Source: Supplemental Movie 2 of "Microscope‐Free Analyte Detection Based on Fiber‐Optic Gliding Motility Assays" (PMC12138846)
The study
The authors build a gliding assay on the flat, polished end of a 200 µm optical fiber. There are no cells: purified Drosophila kinesin-1 motors are stuck to the casein-coated surface and, with ATP, propel taxol-stabilised microtubules made from pig brain tubulin. A photodiode can read fluorescence returning through the fiber.

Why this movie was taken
To see directly, with a microscope, what happens on the fiber tip. The view is a single greyscale panel looking at the tip, lit by light travelling down the fiber; bright signal is fluorescently labelled microtubules. The disc matches the fiber core in size. Printed labels: 30 minutes total, sped up 90x, scale bar 20 µm. Unsure: the text links Movie 1 to Alexa647-labelled microtubules without analyte, and Movie 2 to biotinylated microtubules with 1 µM Neutravidin, a protein with four biotin-binding sites. The frames do not state the condition, and the file could be either.

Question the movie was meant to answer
How do the number, arrangement and movement of microtubules on the fiber tip behave over 30 minutes?

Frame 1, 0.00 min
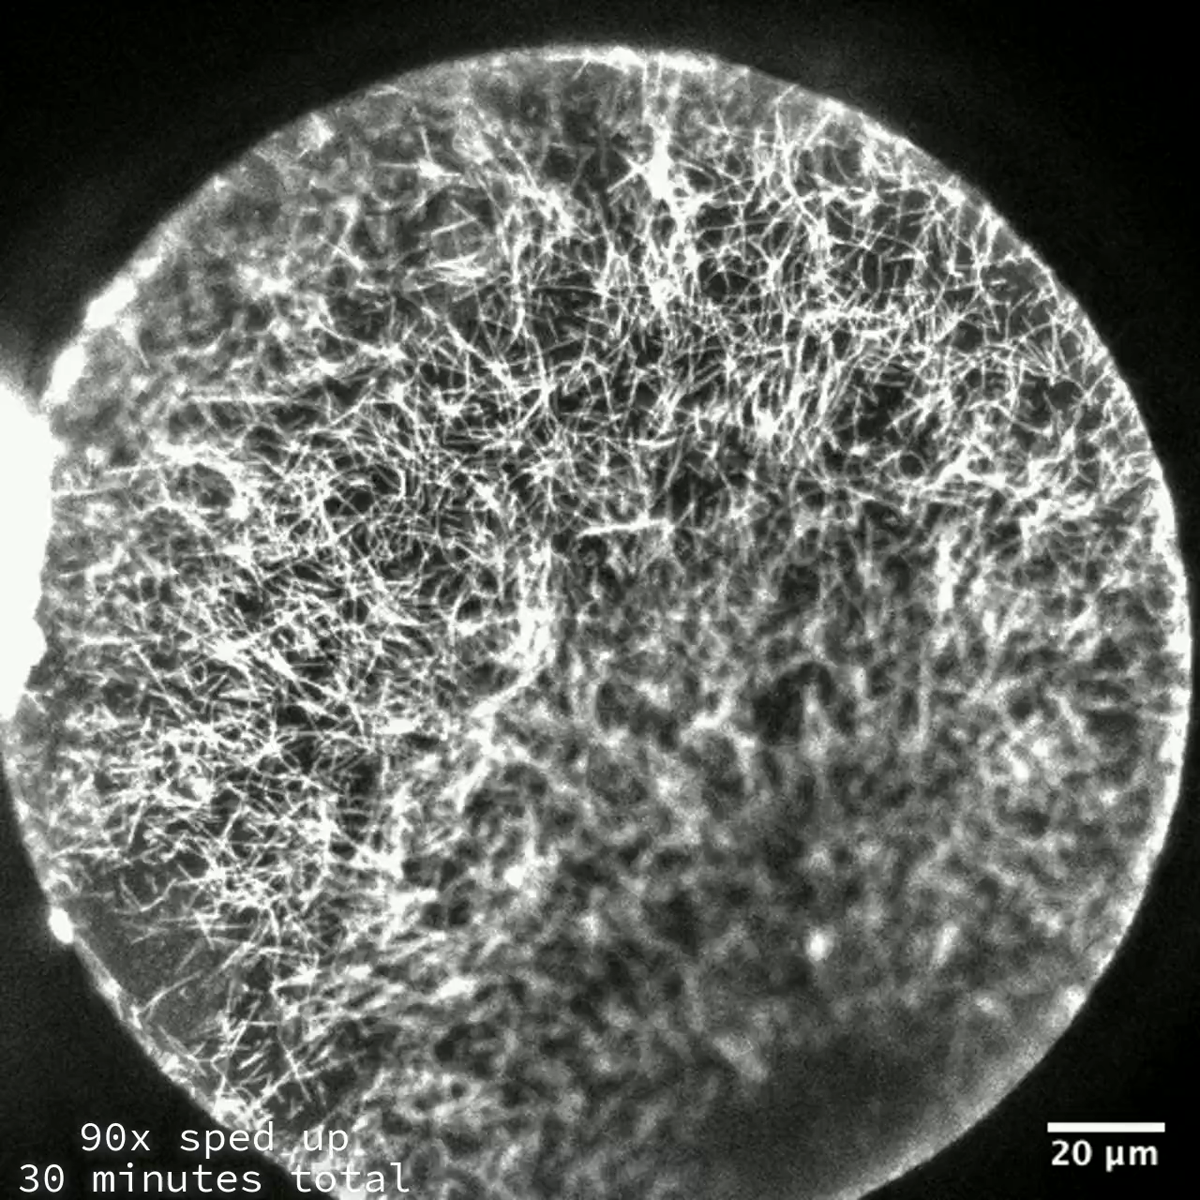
Kinesin-1 motors, stuck to the casein-coated fiber tip, are here a fixed carpet that moves microtubules instead of cargo. Each motor hydrolyses ATP to step toward a microtubule's plus end; because the motor is anchored, the filament glides with its minus end leading. In other kinesin-1 assays, gliding runs at roughly 0.6-1 µm/s (PMC12100704, PMC3108588), enough to cross this tip within minutes. Taxol suppresses growth and shrinkage, so changes in filament number or arrangement should come mainly from landing, detachment, breakage, transport or bundling. The companion movie shows two labels on one tip: one population gathers into thick, curled bundles and closed rings that stop changing, as expected for biotinylated filaments linked by Neutravidin, while the other stays dispersed. The present movie has a single label, so it is probably the analyte-free condition, although its frames do not say so.

At the start, microtubules already crowd the tip. Where focus is sharp, individual filaments, many about 5-10 µm long, cross at all angles with no common direction, as expected if they landed at random. Some converge into brighter nodes and thicker strands, which could be chance overlap or sticking. The softer mesh across the lower tip probably reflects tilt or filaments lying above the focal plane, so its density is uncertain. The saturated mass at one edge may be aggregated tubulin. One frame cannot show whether the motors are working; displacement in later frames will.

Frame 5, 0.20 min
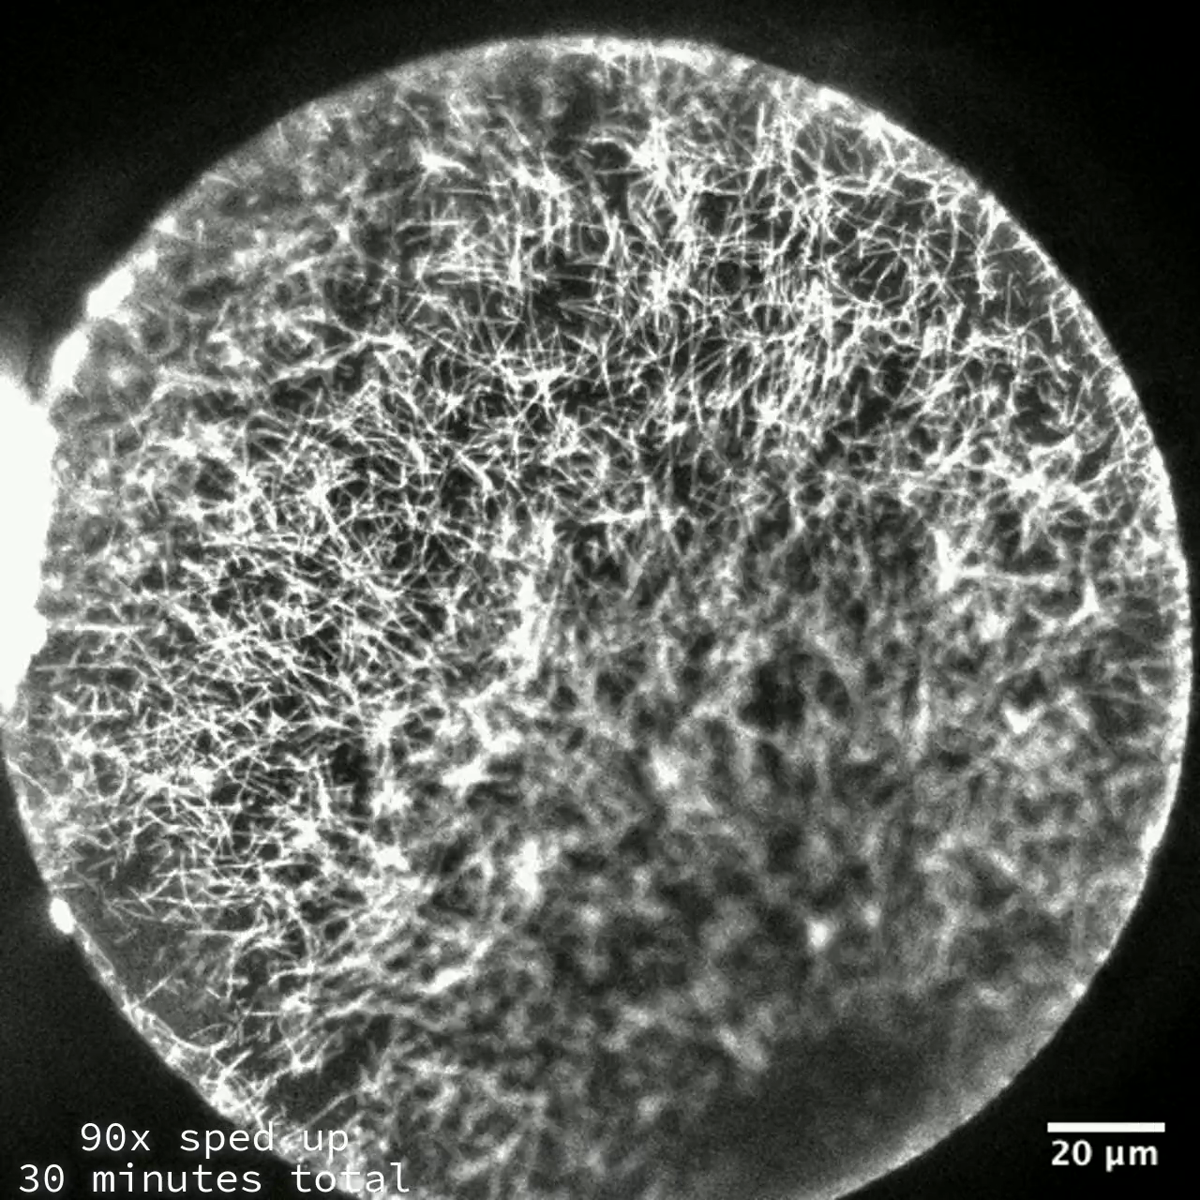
The kinesin carpet appears to be active: over about 12 seconds, microtubules in the sharp region change places while most still overlap their earlier outlines from one 6-second step to the next. Where single filaments can be followed, they advance along their own axes, as gliding requires, but crowding hides most ends, so I cannot give a speed. At 0.6-1 µm/s a filament would move about its own length in 6-12 seconds, and the overlap that remains suggests these filaments are slower. The fiber itself shifts by only about 2 µm, and a bright spot in the blurred area moves with it, so drift does not explain the reshuffling. Flow would favour one direction, and none appears.

Filaments in the softer mesh also rearrange, so motors probably work there too. Thicker strands change unevenly: the curved strand near the centre largely persists, while the vertical one near the upper rim breaks up into separate filaments. At least some gatherings are therefore temporary, which favours traffic and overlap over permanent links there. Overall coverage has not clearly changed.

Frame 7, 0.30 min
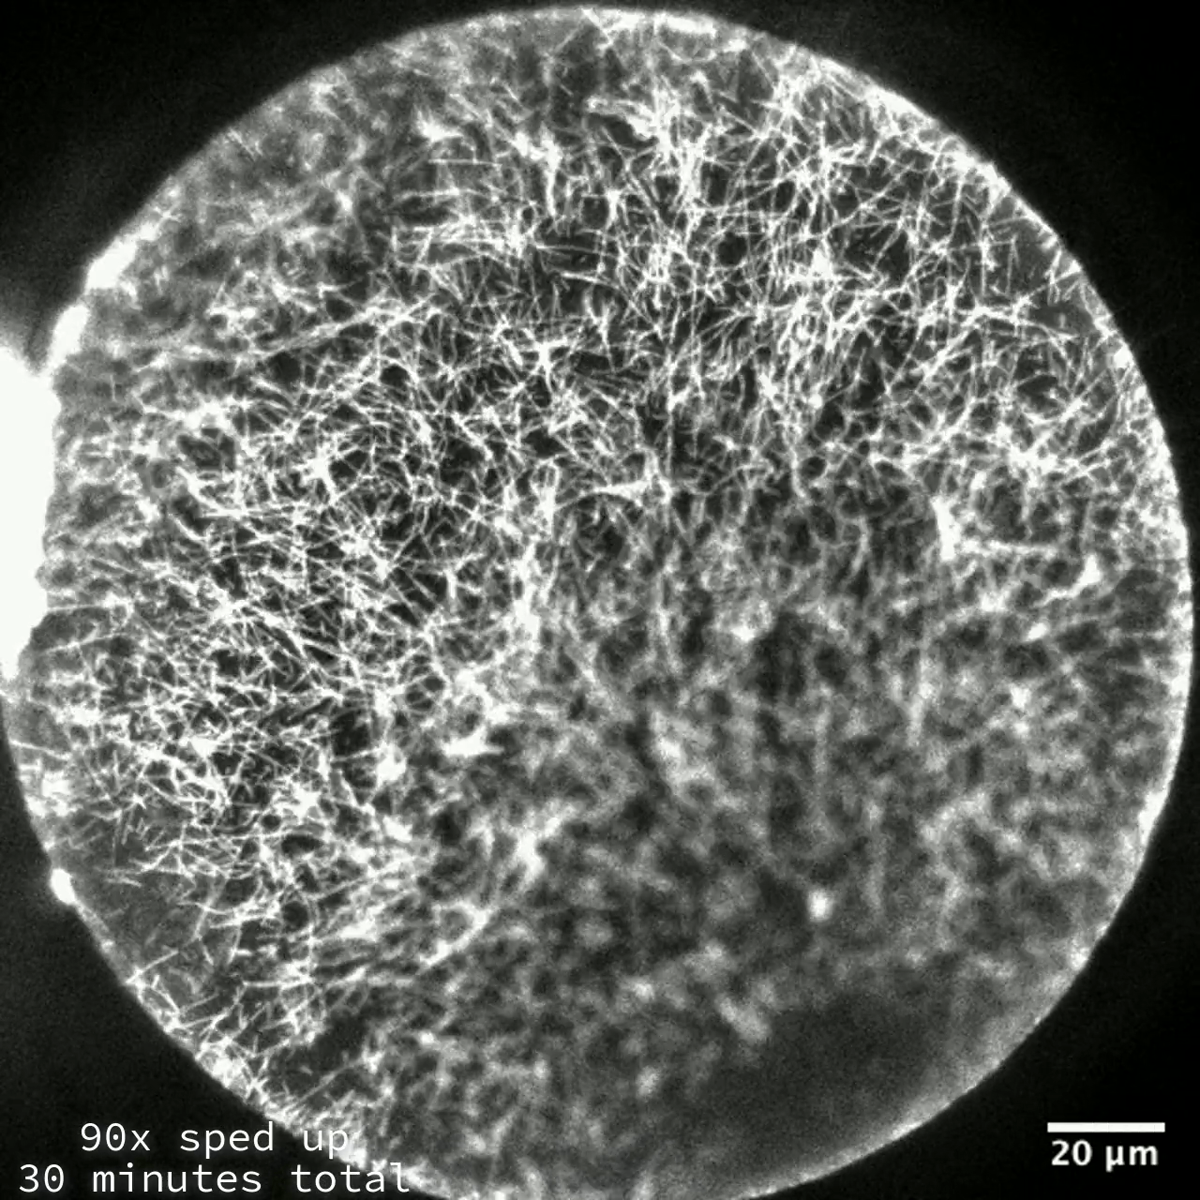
The kinesin carpet keeps the loose filaments moving, while some larger gatherings stay put. The whole fiber shifts by about 5 µm in these 6 seconds, too far to ignore. Relative to the rim, though, individual microtubules still change places: in the upper part of the tip, a group of roughly parallel filaments gives way to a more tangled, crossing arrangement. Many other filaments still overlap their previous outlines, so the advance in 6 seconds is less than a filament length, in keeping with slow gliding in many directions.

The L-shaped cluster toward the right rim and the curved strand near the centre keep their shapes and move only with the fiber. Their filaments may be held by inactive motors, stuck to the surface or entangled, although slow gliding within a bundle would also change its outline little in 6 seconds. The tip therefore seems to hold a mobile population around slower or trapped clusters, with no clear change in overall coverage.

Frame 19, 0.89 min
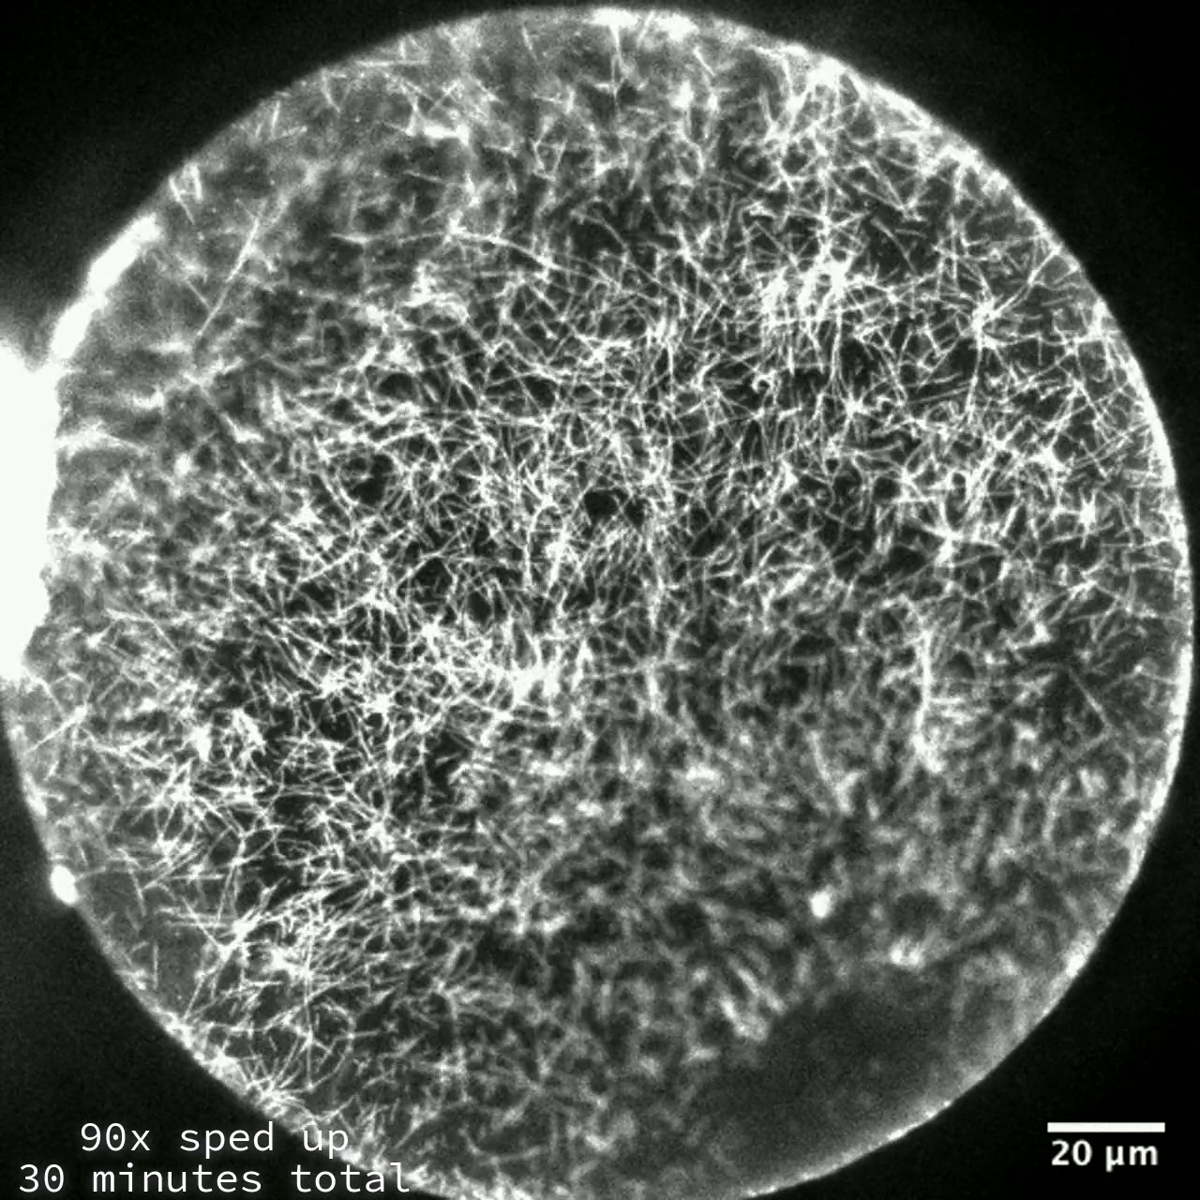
The motor carpet keeps redistributing microtubules, and even the thicker gatherings are now being remodelled. Over these 35 seconds the curved strand near the centre and the L-shaped cluster toward the right rim lose their forms, so my earlier suggestion that they were trapped holds only for seconds, not lastingly. Meanwhile a dense group of roughly parallel filaments builds up left of centre and then stays near the same place for the last 12 seconds or so. Probably filaments arrive, collide and linger there before motors pull them on; weak sticking or a few crosslinks could slow their exit. The rim and the isolated bright spot barely move, so fiber drift is not the cause.

The central part of the former soft mesh now resolves into short, crossing microtubules, while the upper-left margin softens. This is mainly a focus shift, so it does not show new landing. It does confirm that filaments occupy the mesh too, still without a common direction.

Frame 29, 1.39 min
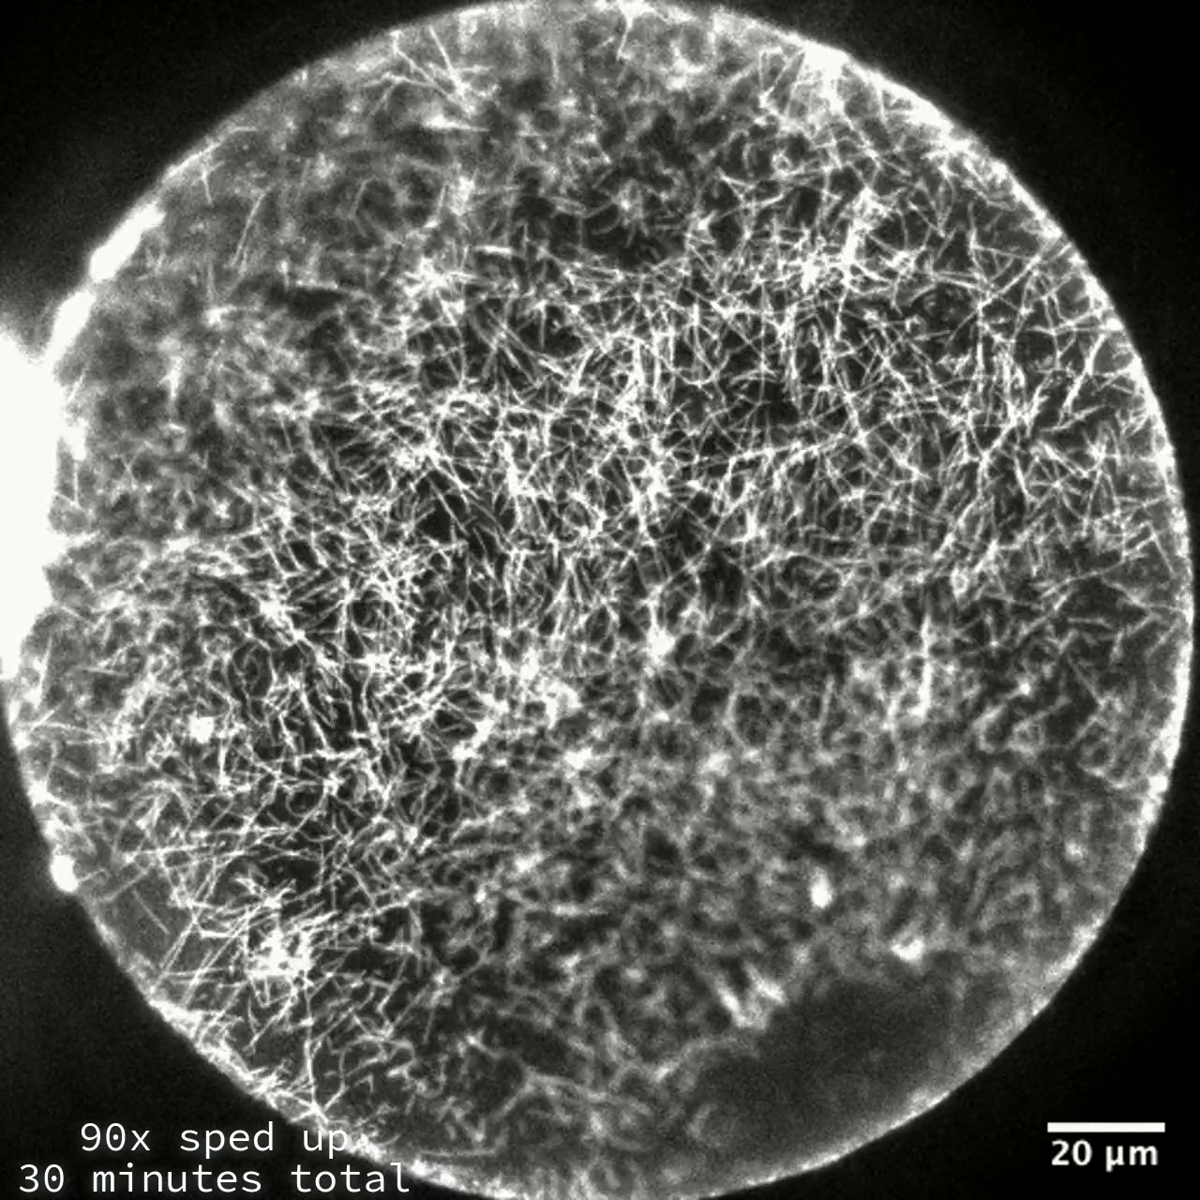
The kinesin carpet keeps turning over individual microtubules, and their steps along their own axes centre on about 0.4 µm/s, slower than the 0.6-1 µm/s of other assays. Some gatherings outlast their members' arrangement. In the sharp upper-right area, the dense patch persists for the whole 30 seconds but draws out from a broad tangle into a short, thick strand. Nearby, a star-shaped node near the right rim fades by about 15 seconds. Left of centre, the parallel group stays recognisable for about 24 seconds, then shrinks to a small knot. Toward the lower left, loose filaments gather into a tighter cluster. Gathering and dispersal therefore happen side by side, as expected if motors pull tangled filaments in different directions; sticking could prolong contact.

At the edge of the dark patch near the lower right rim, a few short, parallel strands barely change. They are probably stuck or out of motor reach. The patch itself stays nearly featureless: it may lack motors or filaments, or lie out of focus. Focus loss explains the softer upper-left mesh, and overall filament number has not clearly changed.

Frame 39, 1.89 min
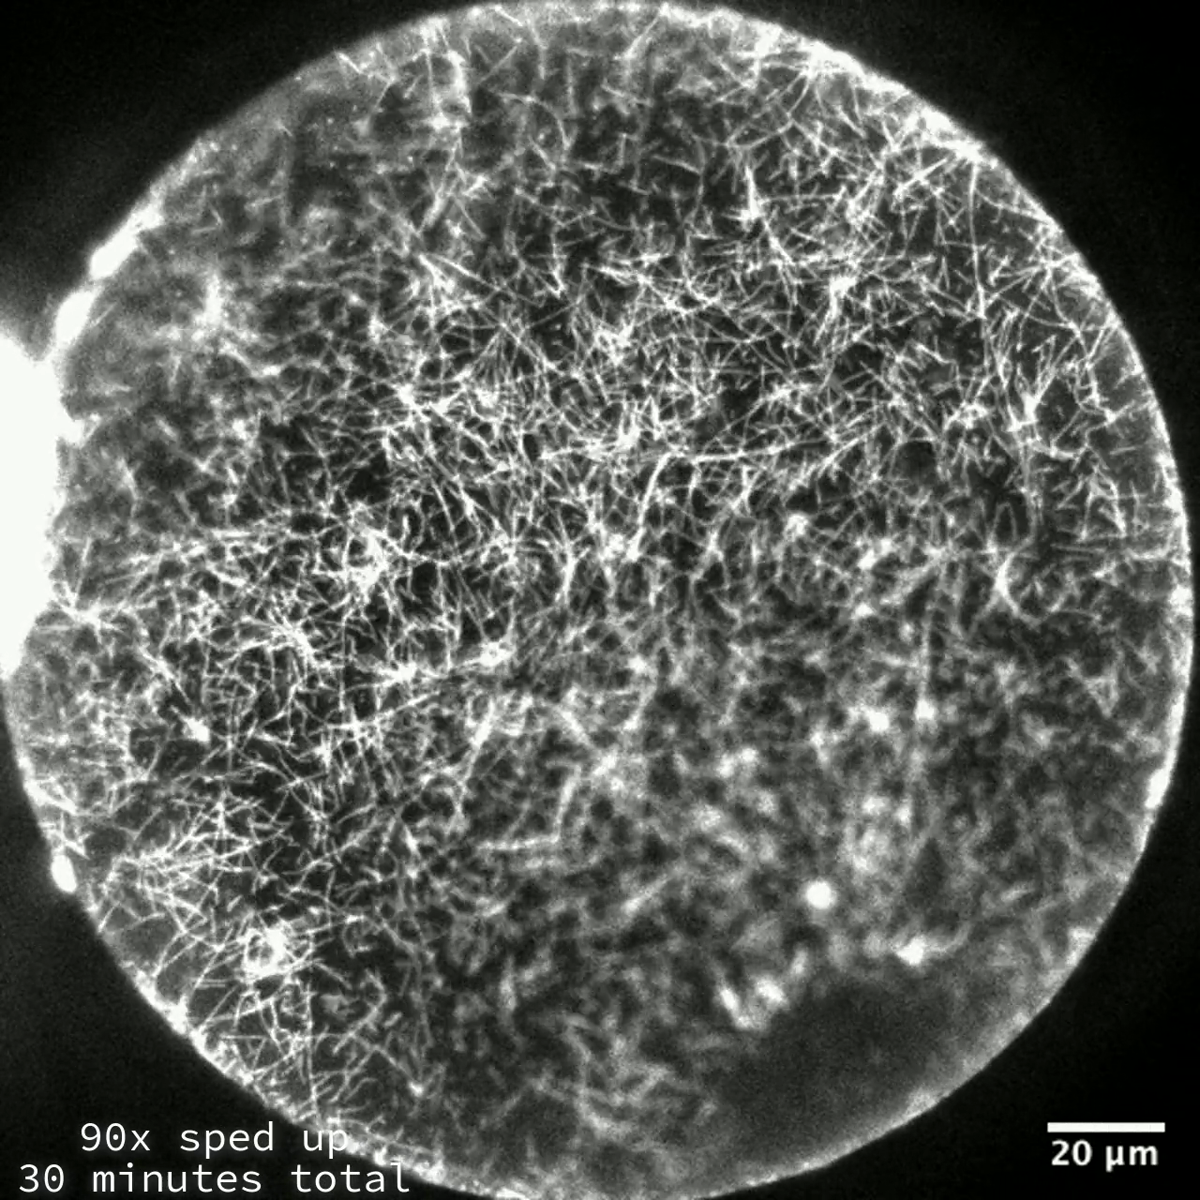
Gliding microtubules are gathering around a few longer-lived meeting points while most of their neighbours continue to change places, moving along their axes at about 0.35 µm/s. Left of centre, a loose tangle stays in roughly the same place for all 30 seconds and tightens into a compact node, most clearly after about 1.54 min. The lower-left cluster also persists and becomes more compact, whereas the diagonal strand between them loosens into separate filaments. Below the node, filaments gather into a strand joining two bright points, and near the centre a straight strand about 20 µm long appears by 1.74 min. It is longer than most single filaments, so several have probably lined up or overlapped.

Motors can draw filaments together this way through collisions, but lasting nodes also suggest some sticking; aggregation or inactive motors could do the same. The few strands beside the dark patch still hardly move, supporting immobilisation there. Focus has shifted toward the upper tip, so the sharper filaments there are not evidence of landing. In the best-focused areas, total filament length per area is now about a tenth lower than at the start, a first hint of net loss.

